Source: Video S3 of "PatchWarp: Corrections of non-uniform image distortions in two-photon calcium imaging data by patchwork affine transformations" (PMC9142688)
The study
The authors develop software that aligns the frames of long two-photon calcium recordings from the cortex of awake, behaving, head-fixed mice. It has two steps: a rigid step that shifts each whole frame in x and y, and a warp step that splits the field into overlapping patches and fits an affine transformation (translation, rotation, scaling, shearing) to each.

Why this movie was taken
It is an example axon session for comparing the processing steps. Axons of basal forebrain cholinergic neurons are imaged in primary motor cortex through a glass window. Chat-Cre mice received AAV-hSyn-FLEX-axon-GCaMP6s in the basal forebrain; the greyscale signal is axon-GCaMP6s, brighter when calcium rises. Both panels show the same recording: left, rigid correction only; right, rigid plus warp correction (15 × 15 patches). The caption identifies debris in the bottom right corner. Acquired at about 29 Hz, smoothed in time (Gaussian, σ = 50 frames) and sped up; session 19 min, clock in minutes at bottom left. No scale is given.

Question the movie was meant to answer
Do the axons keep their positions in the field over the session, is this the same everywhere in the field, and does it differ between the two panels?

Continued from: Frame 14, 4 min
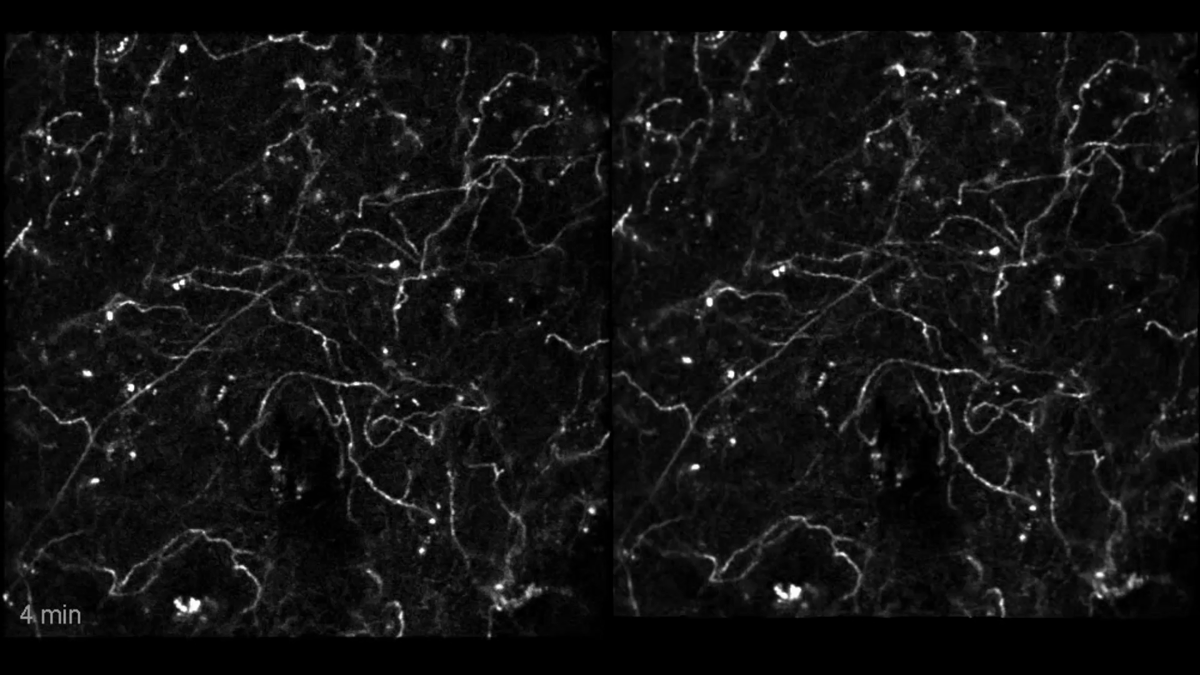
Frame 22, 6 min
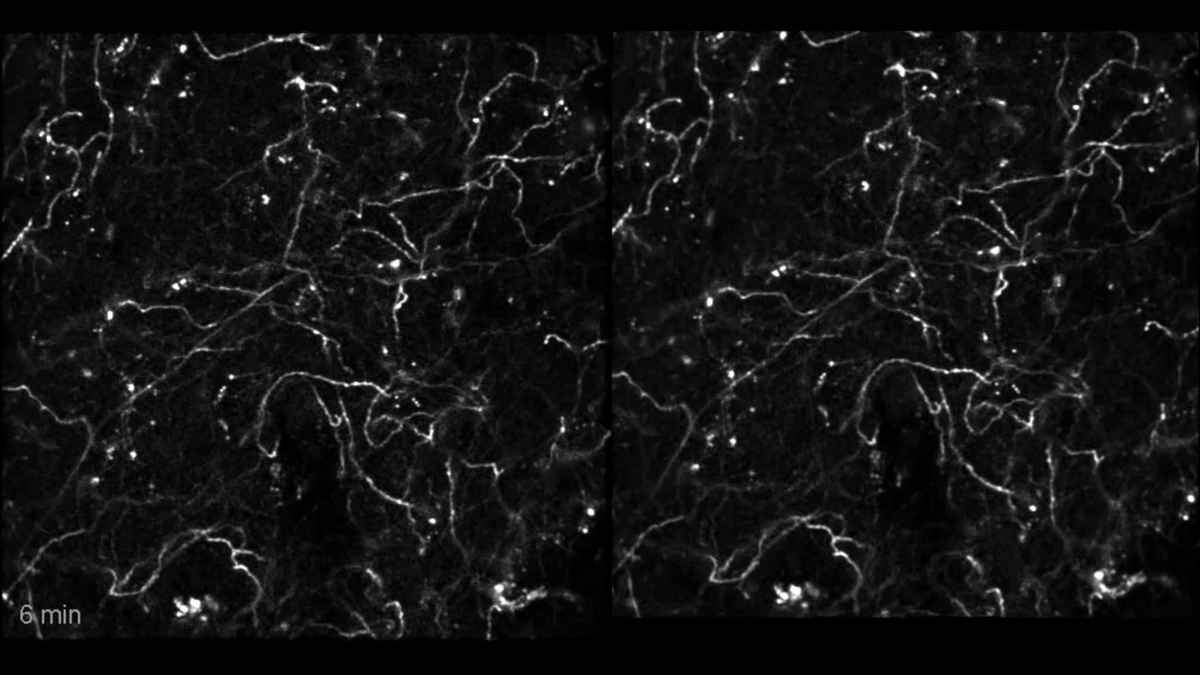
The cortex has probably moved in depth again, but this time in steps. The cholinergic arbor holds its earlier view at first. Around 5 min the arch's inner, curling limb brightens while the outer one weakens, then the outer limb partly recovers before the inner one dominates by 6 min. My earlier idea of two preferred depths is therefore too simple: the tissue also passes through, and briefly sits at, intermediate levels.

Distant fibres follow the same final change. The long diagonal axon's lower part fades, the upright fibre above it becomes continuous, and the continuation below the angular branch dims. A thin strand also appears between the arch's crown and a neighbouring bead, more likely brought into focus than newly grown. The debris brightens and spreads in step, so refocusing again explains more than calcium, although calcium may contribute.

The side-to-side spread of the axons does not grow measurably over these two minutes, so the in-plane deformation of the first minutes has slowed. The rigid-only panel still carries what it gained then, while the warped panel remains close to its early layout.

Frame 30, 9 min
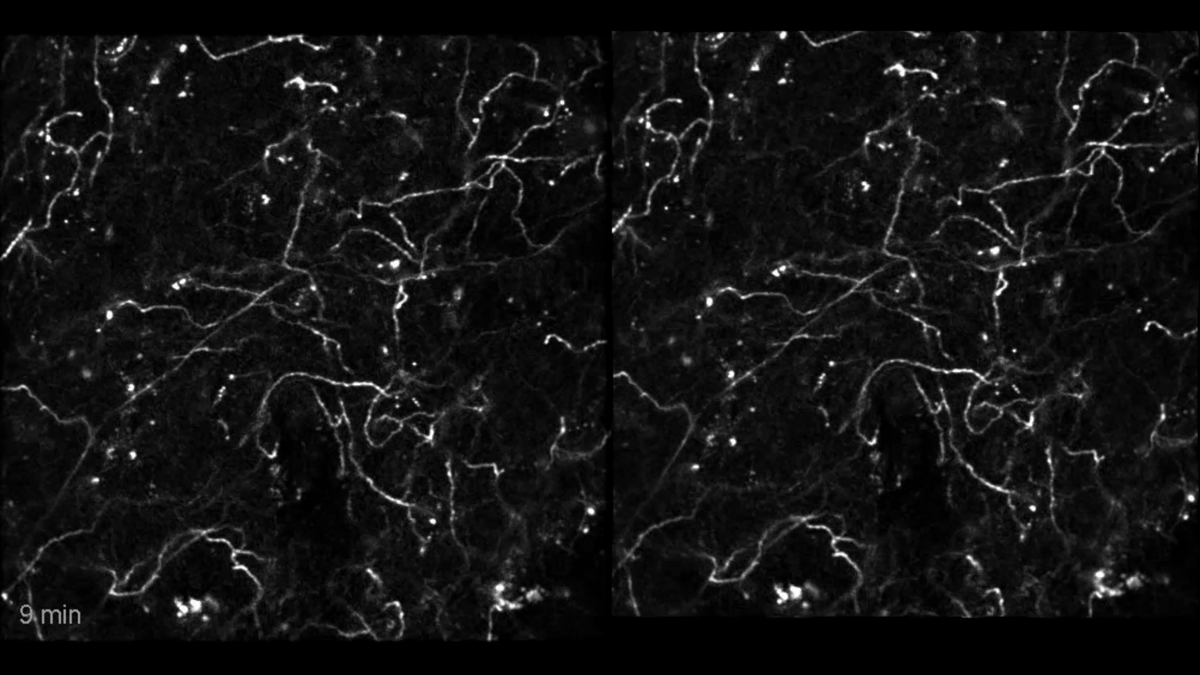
The cortex has probably made two brief depth excursions and returned each time, leaving the cholinergic arbor in its 6 min view. Around 7 min the arch's outer limb sharpens as the inner, curling limb fades, and a bead and the continuation below the angular branch come up near the descending axon's end. By about 8 min the inner limb dominates again while the arch and many neighbouring fibres are dimmer. Soon afterwards the outer limb and the descending axon's side branch partly return, and by 9 min the inner limb and the upright fibre above the diagonal axon dominate once more.

The dimming and recovery around 8 min could include a fall and rise in axonal calcium, but the accompanying change of segments means defocus may be enough.

Because the arbor shows much the same view at 6 and 9 min, it gives a clean test of position. In the rigid-only panel the sides of the field drift a further 0.1% apart and the tissue around the arch and dark zone moves slightly toward the debris edge. The warped panel's axons barely move. The tissue is therefore deforming slowly and unevenly, and warping removes most of it, although the shift is too small to see by eye.

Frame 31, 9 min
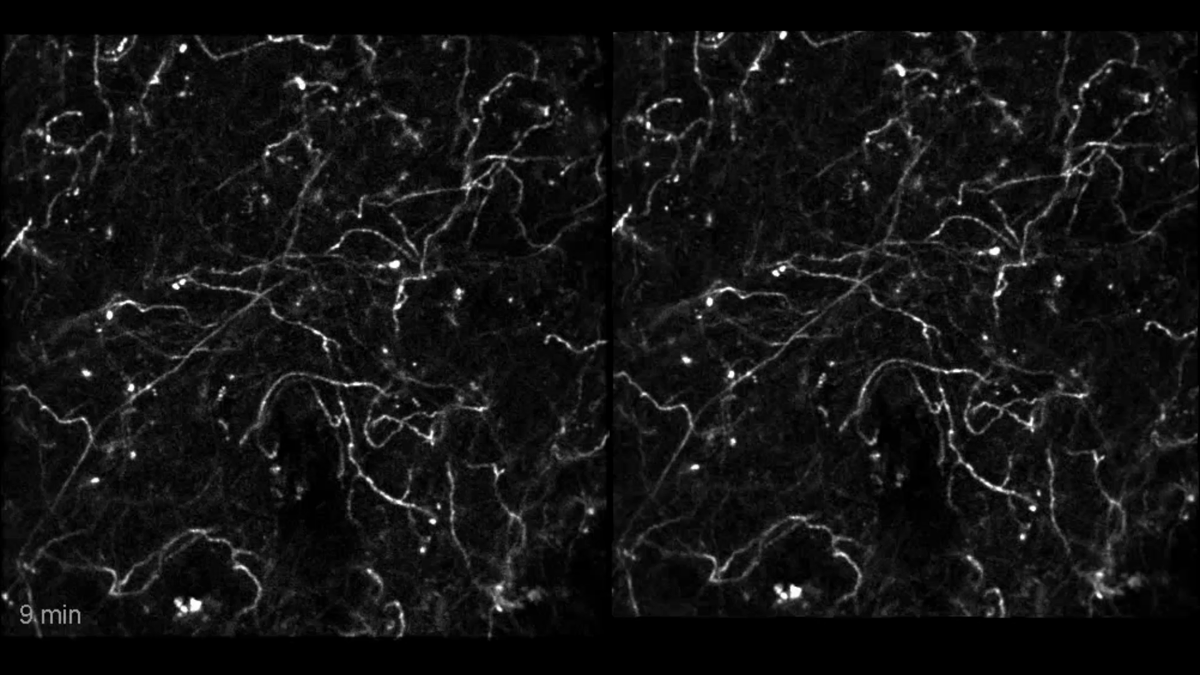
The cortex has probably moved from the depth of the 6 min view to the level seen at 4 min, within about 20 s, because the cholinergic arbor again shows that set of segments. The arch's inner, curling limb fades while its outer limb strengthens, and the descending axon regains its upright side branch. The fibre below the angular branch is now continuous toward the debris, which shrinks and dims. The long diagonal axon strengthens, and a straight oblique fibre replaces the upright one above it.

Around the far branch point, a steep connecting fibre sharpens as the thin fibre running sideways from its lower end nearly disappears. Such opposite changes in neighbouring axons, along with dimmer debris, fit refocusing better than a shared calcium change, though calcium may contribute. Small bright spots at the edge of the dark zone probably come into focus too.

The crown, loops, hook and beads move by less than a third of a pixel in either panel during this large swap, so it is almost purely axial and gives warping nothing to correct.

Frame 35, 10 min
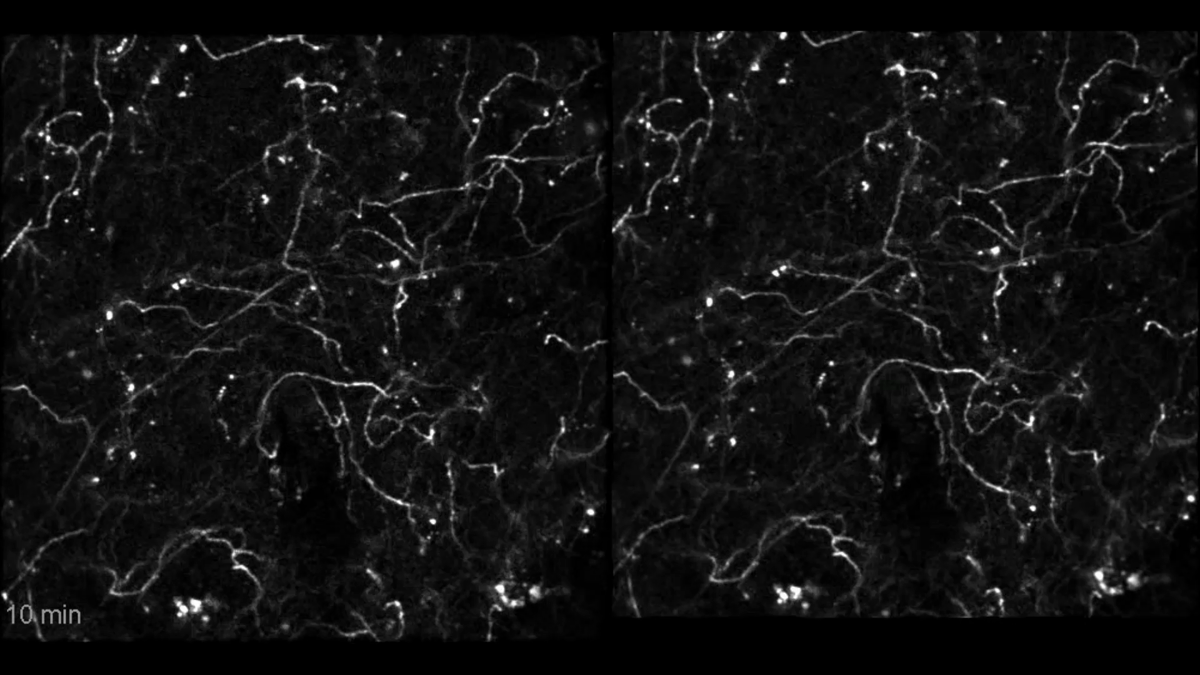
The cortex has probably moved in depth again, and in steps. The cholinergic arbor starts shifting toward its alternate view, partly reverses, then completes the change by 10 min. The continuation below the angular branch weakens, returns and then nearly vanishes. The arch's outer limb fades at the end as the inner, curling limb dominates, and the descending axon loses its upright side branch. The upright fibre above the long diagonal axon becomes continuous while the diagonal's lower part fades.

The debris brightens and spreads as the descending axon dims, which again favours refocusing, although axonal calcium may also be falling there. The forked axons on the far side of the arbor stay traceable throughout. They may lie flatter in the focal plane, or the tissue there may move less in depth; one plane cannot distinguish these.

The crown, loops and beads hold their places to within half a pixel over this step in both panels, so the change is mainly axial. The sideways spread already present in the rigid-only panel does not grow measurably.

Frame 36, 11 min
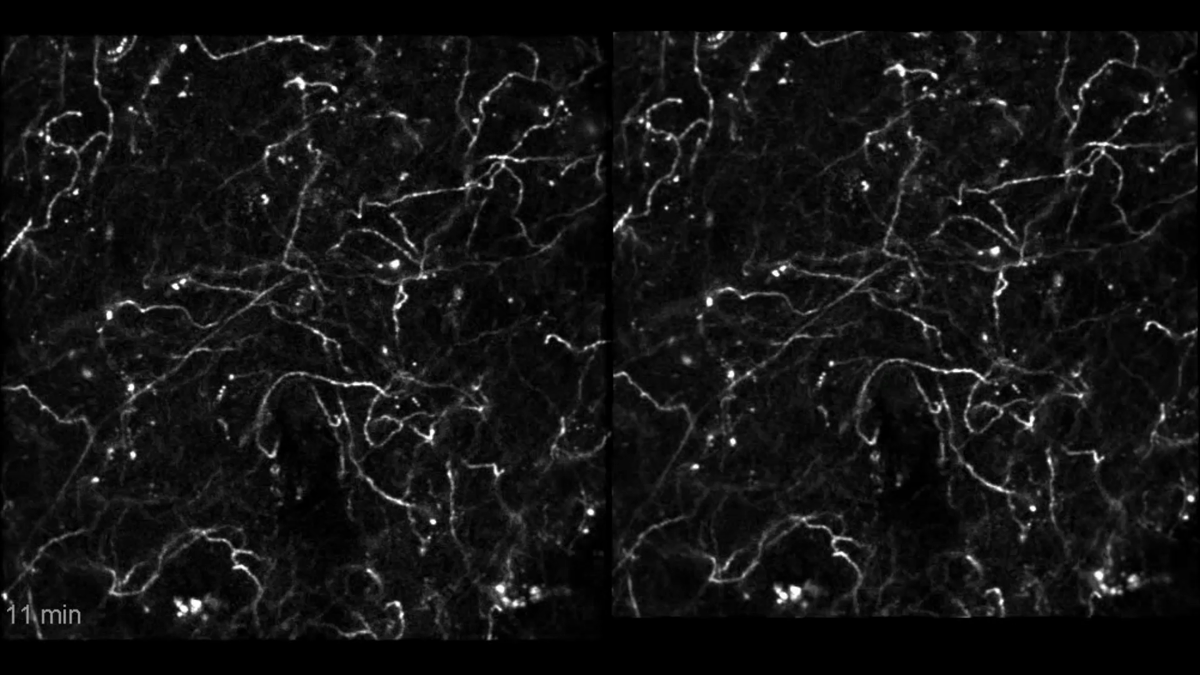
The cortex has probably come back partway, because the cholinergic arbor now shows segments from both of its alternate views. The arch's inner, curling limb stays clear while a stub of the outer limb returns beside it. The descending axon faintly regains its upright side branch, and the continuation below the angular branch reappears as the debris becomes more compact. The tissue could be resting at an intermediate depth or moving between depths fast enough for the temporal smoothing to blend both views.

Most axons also gain contrast, among them the strand from the crown to the neighbouring bead, the loops, a link between the loops and descending axon, and the long diagonal axon's lower part. Rising calcium in many axons could contribute. A few beads beyond the angled fibres dim and the debris shrinks, however, so the rise is not uniform and refocusing remains likely.

The crown, loops and beads hold their places during this step in both panels, so the visible change is axial or calcium-related rather than in-plane motion that warping could correct.

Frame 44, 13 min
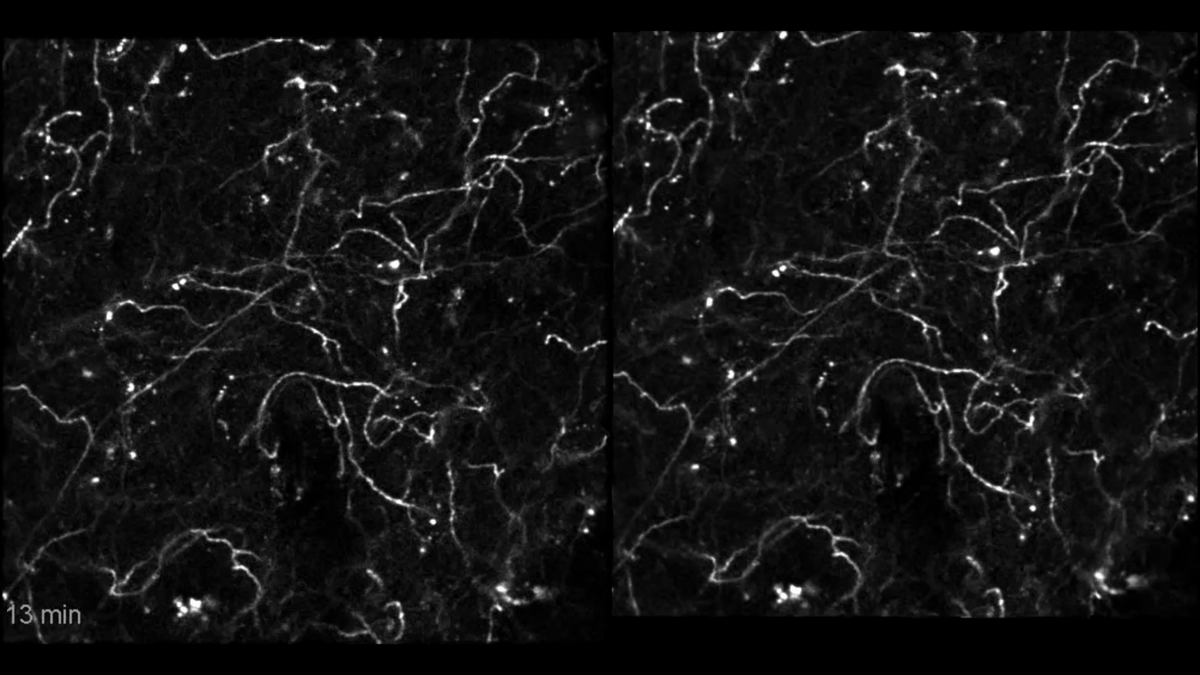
The cortex has probably swung through its usual depths several times before settling at an intermediate one. By 11 min the cholinergic arbor shows the outer-limb view: the arch's outer limb, the descending axon's upright side branch and the continuation below the angular branch are clear, and the debris is compact. Around 12 min it flips: the outer limb and side branch fade, the inner, curling limb dominates, the upright fibre above the diagonal axon becomes continuous and the debris brightens. The next sample, about 20 s later, shows the outer-limb view again. The arch's limbs trade once more before both are visible together by 13 min.

Many axons dim during the flip at 12 min. Falling calcium is possible, but the simultaneous exchange of segments and the brighter debris make defocus the simpler cause.

The rigid-only border creeps steadily in one direction, so the whole tissue is probably drifting sideways and being corrected. A smaller uneven part remains: since the start the sides of the field have spread about 0.9% apart in the rigid-only panel but only about 0.2% in the warped one. Warping therefore holds the axons in place better, though it cannot prevent the depth swaps.

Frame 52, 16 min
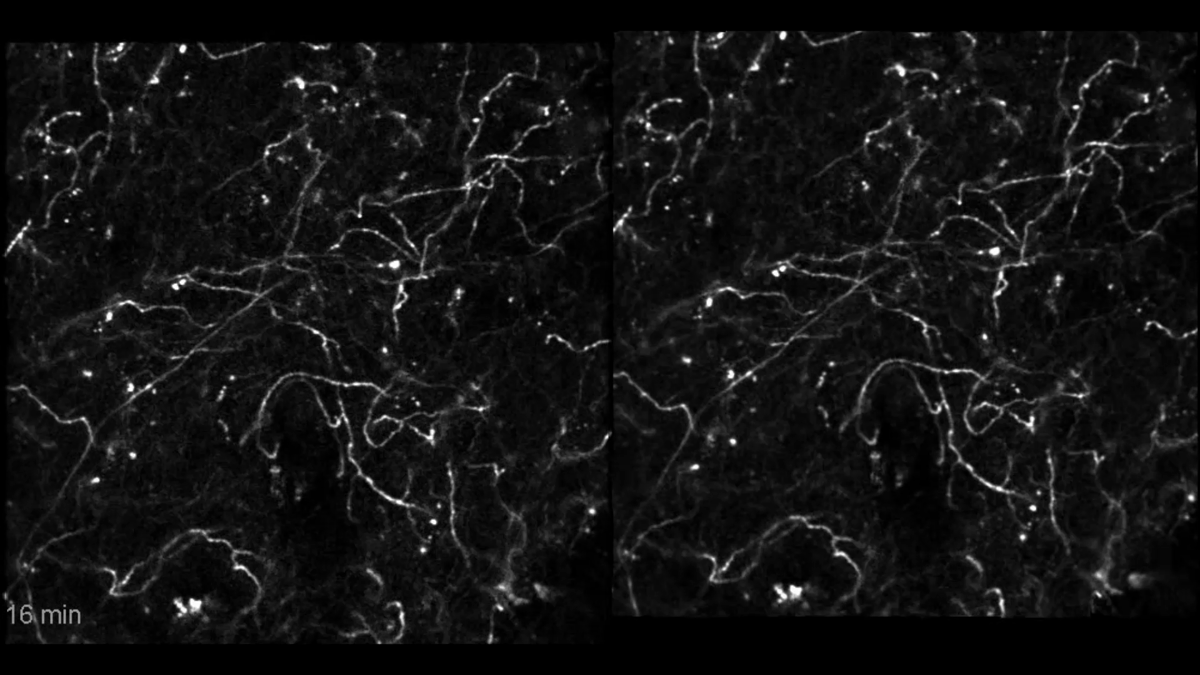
The cortex has probably stayed near the depth reached at 13 min and then crept slightly further the same way, because the cholinergic arbor shows gradual refocusing, with small reversals, rather than another full swap. Both limbs of the arch remain visible throughout, the inner one weakening by the end. The lower stretch of the upright fibre beside the angular branch gains contrast while the angular branch itself fades, mostly toward the end. The descending axon's side branch can be followed further down, and the curved lateral fibre becomes more continuous.

The debris dims and loses its compact bright core, so focus must account for part of this. Falling calcium could add to the dimming of the angular branch.

The rigid-only border keeps creeping the way it had been going, by about 0.7% of the field's width in three minutes, so a steady, corrected drift of the whole tissue accompanies the depth creep. Within the arbor the motion is uneven. In the rigid-only panel the sides of the field reach about 1% more separation than at the start and the tissue around the dark zone has moved toward the debris edge. In the warped panel the axons keep their positions about three times more closely.

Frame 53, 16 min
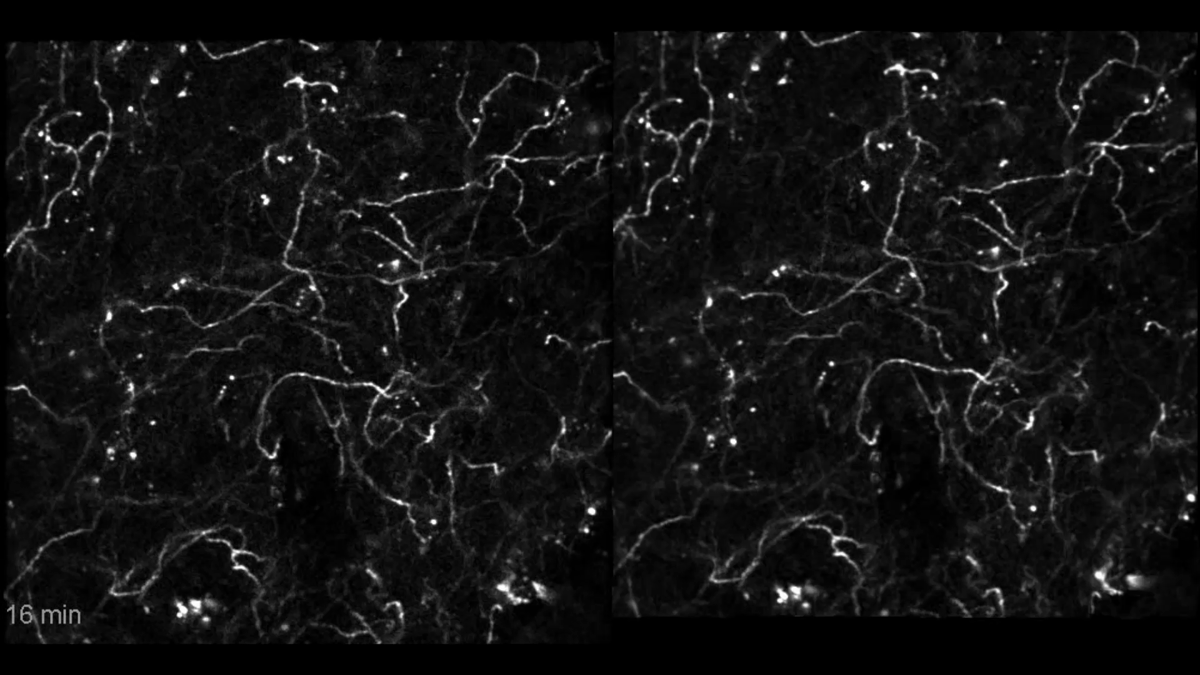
The cortex has probably jumped in depth within about 20 s, undoing the slow creep of the previous three minutes and going past the level of the 6 and 10 min views. This is the largest single change so far in which cholinergic segments are visible. The arch's outer limb has almost gone while the inner, curling limb is bright to its tip. The descending axon falls to about half its brightness, the kinked axon above the loops drops further than in any earlier view, and the continuation below the angular branch disappears as that branch returns. The long diagonal axon's lower part vanishes. The upright fibre above it becomes bright, with a sharp bend at its base that is clearer than before, and the upright lateral fibre replaces the curved one.

The debris brightens and spreads while the descending axon dims, so refocusing again fits better than a shared calcium change, though calcium could rise in the upright fibre or fall in the loops.

The arch's crown, the beads beyond it and the paired beads farther away hold their places during the jump to within half a pixel in both panels. This large swap is therefore mainly axial, and warping cannot prevent it.

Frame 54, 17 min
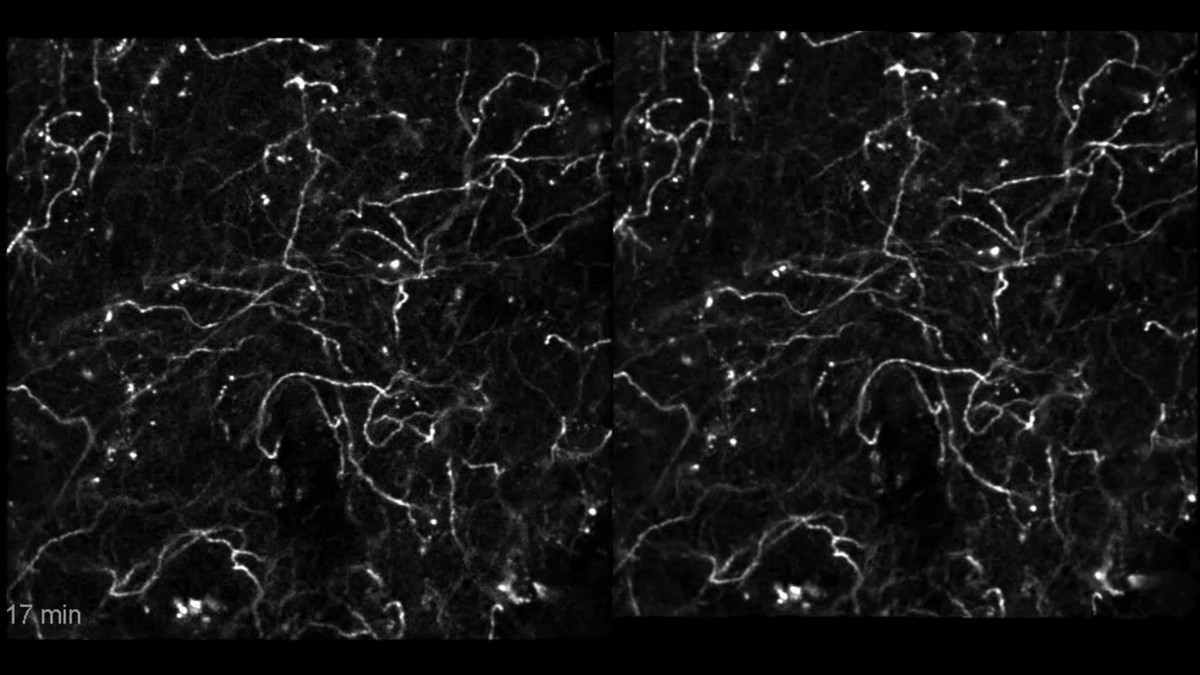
The cortex has probably come back partway in depth, so the cholinergic arbor now mixes segments from its latest and earlier views. The arch's inner, curling limb stays bright to its tip, the upright fibre with the sharp bend stays continuous and the angular branch stays bright, all features of the last 16 min view. Yet the loops, the descending axon and the kinked axon brighten, the side branch faintly returns, and the upright fibre beside the angular branch lengthens. Beyond the forked axons, a thin oblique fibre appears where almost nothing was visible, and is more likely refocused than newly grown.

The debris dims and becomes less spread, which again points to focus. Calcium may also be rising in the loops and descending axon, because they brighten along much of their length, but depth alone could produce this.

The whole tissue also shifts sideways: the rigid-only border jumps back by roughly half a percent of the field, reversing part of its long creep. The rigid step absorbs this, because the crown, the bright bead beyond it, the hook and the far branch point hold their places to within half a pixel in both panels.

